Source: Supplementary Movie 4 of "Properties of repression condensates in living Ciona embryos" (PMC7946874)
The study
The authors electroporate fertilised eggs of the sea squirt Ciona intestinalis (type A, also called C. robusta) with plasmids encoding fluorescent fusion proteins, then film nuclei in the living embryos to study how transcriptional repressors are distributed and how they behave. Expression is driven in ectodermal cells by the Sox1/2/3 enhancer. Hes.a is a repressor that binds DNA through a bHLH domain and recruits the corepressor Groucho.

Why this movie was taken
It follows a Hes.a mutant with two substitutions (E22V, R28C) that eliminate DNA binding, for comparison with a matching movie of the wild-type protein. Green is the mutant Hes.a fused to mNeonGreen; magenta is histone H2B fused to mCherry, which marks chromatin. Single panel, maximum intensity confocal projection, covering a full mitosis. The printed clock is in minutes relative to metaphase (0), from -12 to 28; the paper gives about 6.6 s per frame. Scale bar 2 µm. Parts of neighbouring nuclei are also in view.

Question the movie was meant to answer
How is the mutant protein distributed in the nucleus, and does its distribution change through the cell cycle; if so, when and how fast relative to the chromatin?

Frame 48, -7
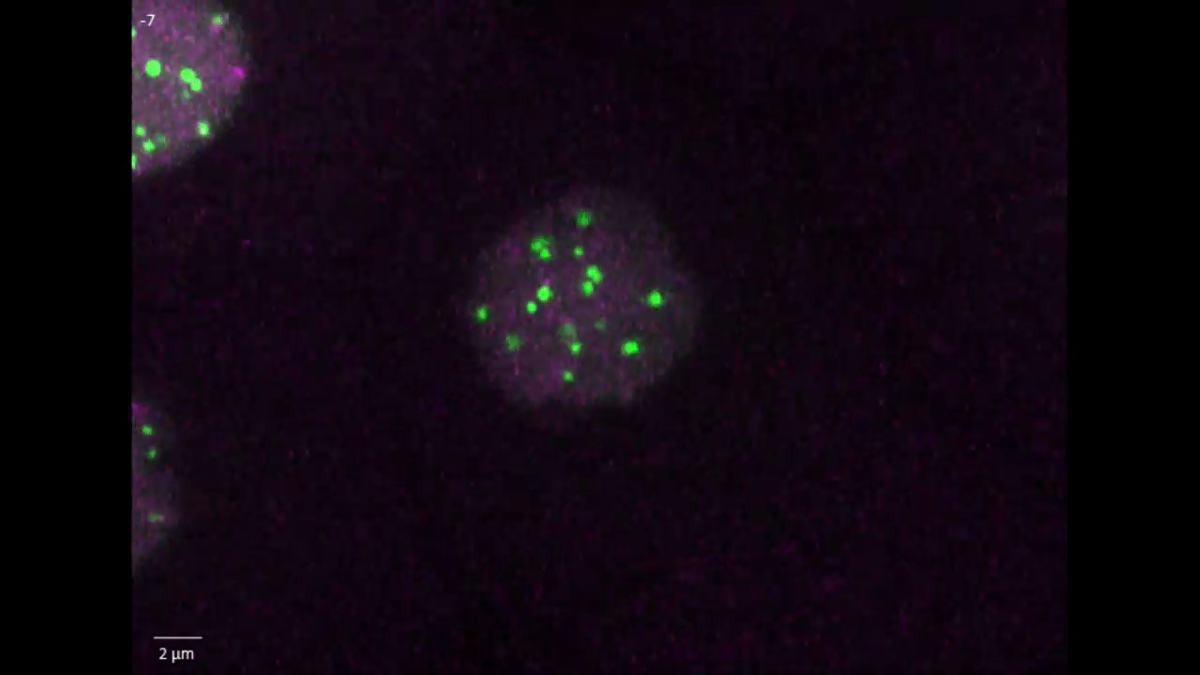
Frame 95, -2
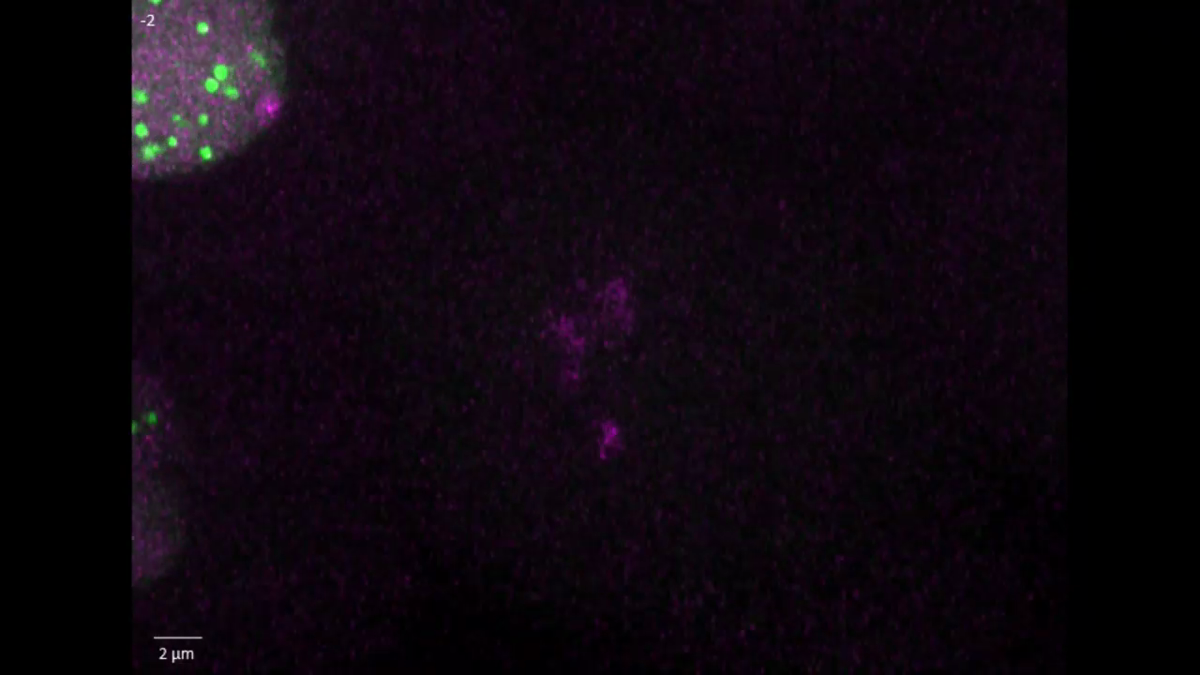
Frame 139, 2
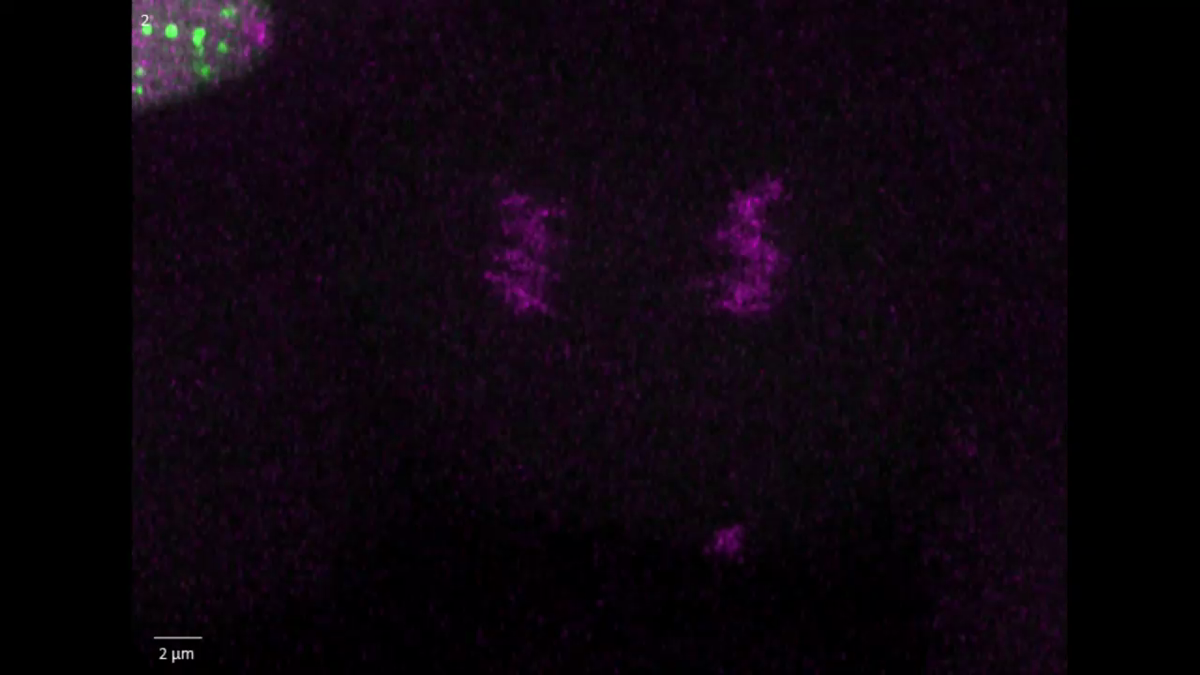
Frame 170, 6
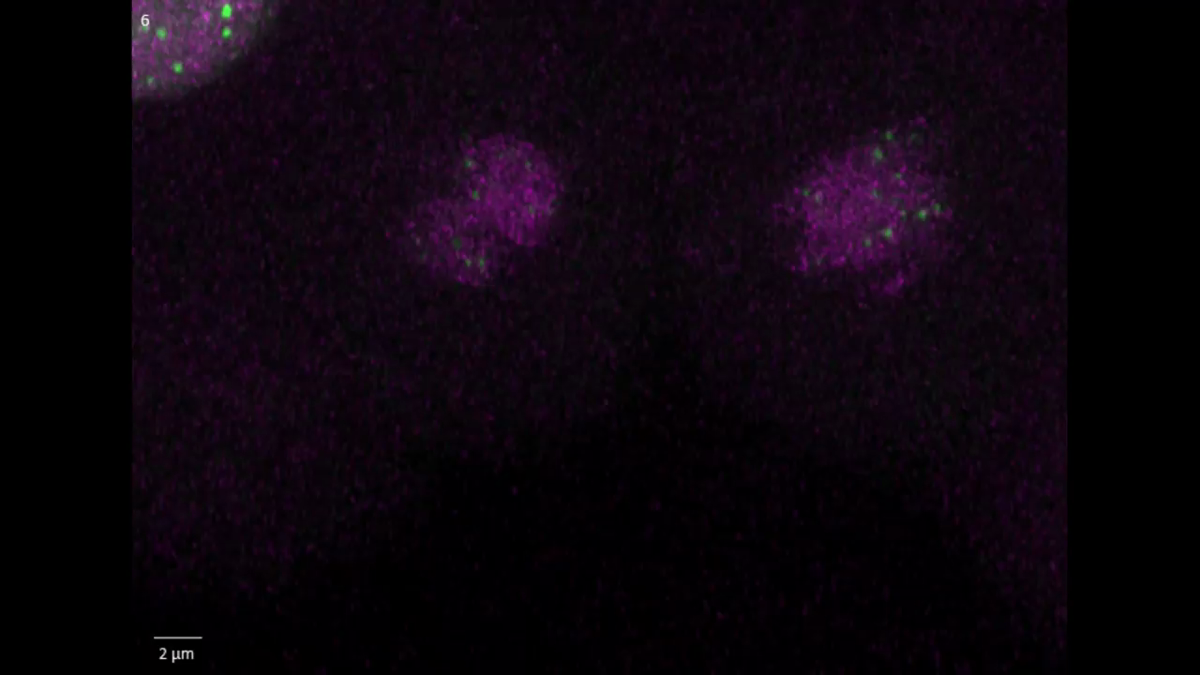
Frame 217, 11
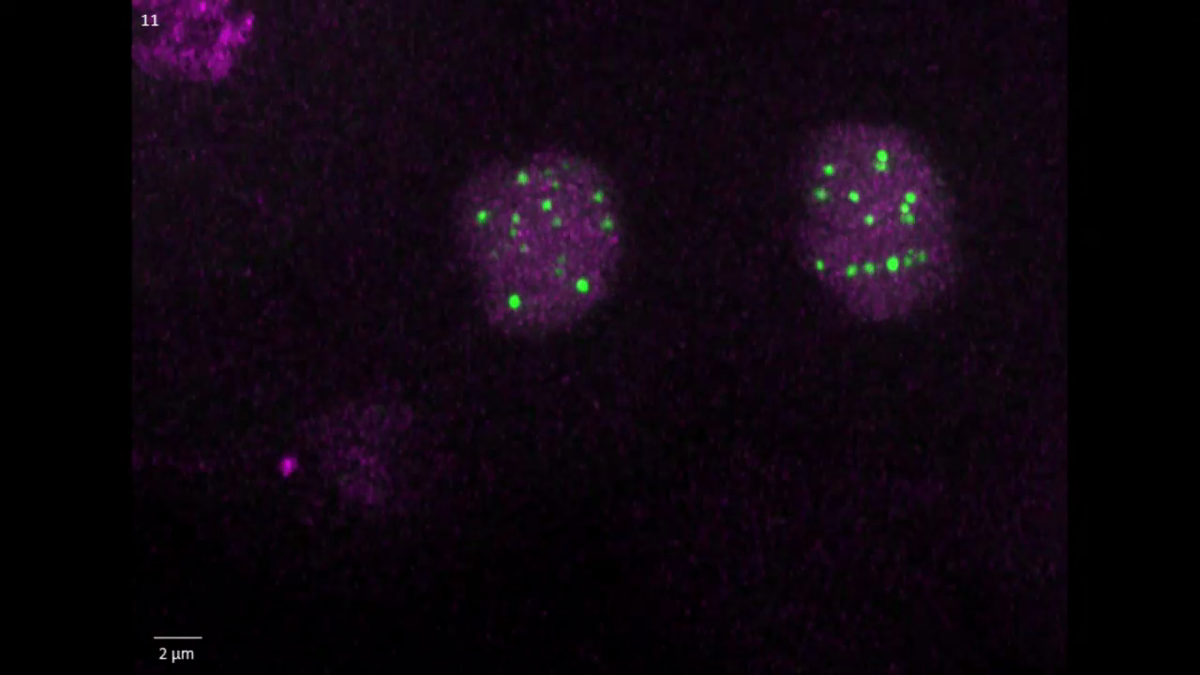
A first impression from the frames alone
An H2B body is expelled sideways from the spindle, parks near the cell edge, then returns to one daughter. Seen: one H2B clump leaves as the nucleus opens, moving about 1.4 µm between frames 95 and 96 (about 0.2 µm/s). It travels across the later spindle axis, not toward a pole, and sits 10 µm or more from the chromosomes from about frame 106 to 145, near the border of the unlabelled area that seems to mark the cell edge. It does not split at anaphase. From about 149 to 170 it moves several µm toward the outer daughter only. Known: plasmid DNA can acquire histones, and transfected plasmid can be excluded from chromosomes. Inference: outward then inward motion suggests a switch in transport as the mitotic microtubule array is remodelled, giving one-sided inheritance of kinetochore-free DNA. This would also make transgene expression mosaic.

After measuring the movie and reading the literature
Stray histone clump leaves, waits, nears one daughter
In one dividing sea squirt embryo cell, a small histone-labelled clump moves quickly from the chromosomes to the cell edge as the nucleus opens, stays there while the chromosomes separate, and then travels back to one of the two new nuclei.

The identity of the clump and the force that moves it cannot be tested here: there is no DNA, plasmid, centromere or microtubule marker, no depth information and no plasmid-free control. What follows is one full event in 3 mitoses examined.

As the nucleus opens, the lower tip of the contracting chromosome mass separates and can be followed frame by frame to the cell border (frames 92-100). Its distance from the chromosomes rises from 4.2 to 11.8 µm in about 40 s, with a peak projected speed of 0.36 µm/s. It stays near the border, 12-14 µm away, while the chromosomes align and separate, without a visible split. From frame 145 it turns back and nears the right daughter, from 12.1 to 3.9 µm by frame 165, while moving away from the left one. It stretches and fades on the way. Merging with the nucleus is likely but inferred, because the last tracked points may be a nuclear lobe.

The first reader's observation thus holds, with a faster exit and an earlier return. 'Not toward a pole' holds only for the final spindle. The exit lay close to the normal of the early chromosome mass, which would suit movement toward an early pole, but that axis is noisy and no pole is visible.

The interpretation stays open. Plasmid is plausible because much of it was electroporated, and H2B bodies occur in two other cells here: one nears a re-forming nucleus, the other sits on a nuclear rim. Against it, no distinct body was found in this nucleus beforehand, movie 3 shows none, and the bodies in movie 1 lie between the daughters instead. A stray chromosome or fragment is almost as likely. Brightness does not decide: the clump is 5-20% of chromosome H2B depending on the frame. The return coincides with furrowing, so a passive share is possible.

The paper does not mention it, and Fig. 5b is cropped on the chromosomes. Clustered fragments inherited by one daughter, plasmid foci unequally divided, plasmid entry at telophase and chromosomes stranded outside the spindle are known. Only the tracked out-and-back path in one Ciona cell remains, and the closest plasmid paper could not be opened. Tagged plasmid with centromere and microtubule markers, against H2B mRNA without plasmid, would decide.

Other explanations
1) A chromosome that failed to congress, or an acentric fragment (about 40%). For: 5-9% of chromosome H2B at frames 123 and 141-144 fits one or a few of 28 chromosomes (number is established knowledge); the clump appears only as chromosomes condense and leaves roughly along the normal of the early chromosome mass. Against: no sister separation resolved; H2B bodies in other cells, though these could also be chromosomal.
2) Non-DNA H2B-mCherry aggregate (about 10%). For: no DNA dye. Against: leaves the chromosome mass, later stretches and fades as chromosomes decondense; fading could also be loss of focus.
3) Body from another cell or depth (about 5%). Against: continuous path from the mass at 92-94. A projection cannot exclude overlap.
4) Passive flow or shape change. Exit: chromosomes stay behind, which argues against bulk flow. Return: coincides with furrowing and rounding, so a passive share is open; distance to the daughter still falls by about 8 µm.
5) Depth movement may alter the projected speeds and brightness.

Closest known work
Nearest opened: PMC10307639 (passages): acentric fragments cluster through mitosis and mostly go to one daughter nucleus (human cells, 13 live events). Same: one cluster, one-sided inheritance, return to a nucleus. Differs: fragments come from micronuclei; the passages read do not describe a trip to the cell edge.
PMC10559310 (passages): transfected plasmid forms lasting cytoplasmic foci, some after leaving the nucleus, and is unequally partitioned. Differs: cultured cells; no exit and return within one mitosis in the passages read.
PMC8776997 (passages): plasmid joins nuclei as envelopes re-form at telophase. Differs: starts in the cytoplasm.
PMC9066052 (passages): misaligned chromosomes outside the spindle zone become wrapped in membrane and missegregate. Differs: long mitotic delay, micronuclei.
Not opened: PMC4932973 (Wang 2016, unavailable), likely the nearest plasmid paper, so novelty relative to it is untested; PMC9101661 (search result).
Left as new: only the tracked out-and-back path in one Ciona cell.

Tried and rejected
Splice or duplicate frames: none. Spindle or asters in averaged background: not resolved. Search for the body before the nucleus opened: hot spots at the lower rim in most frames 2-44 but z mostly about 2, and not there in most frames 47-92; no claim. A faint magenta speck below the cell at frames 76-90, near the later parking site, is unexplained; the clump's path starts at the chromosomes. Brightness as a test of chromosome versus plasmid: too variable. Literature searches for ascidian plasmid inheritance or stray mitotic chromatin: nothing specific.

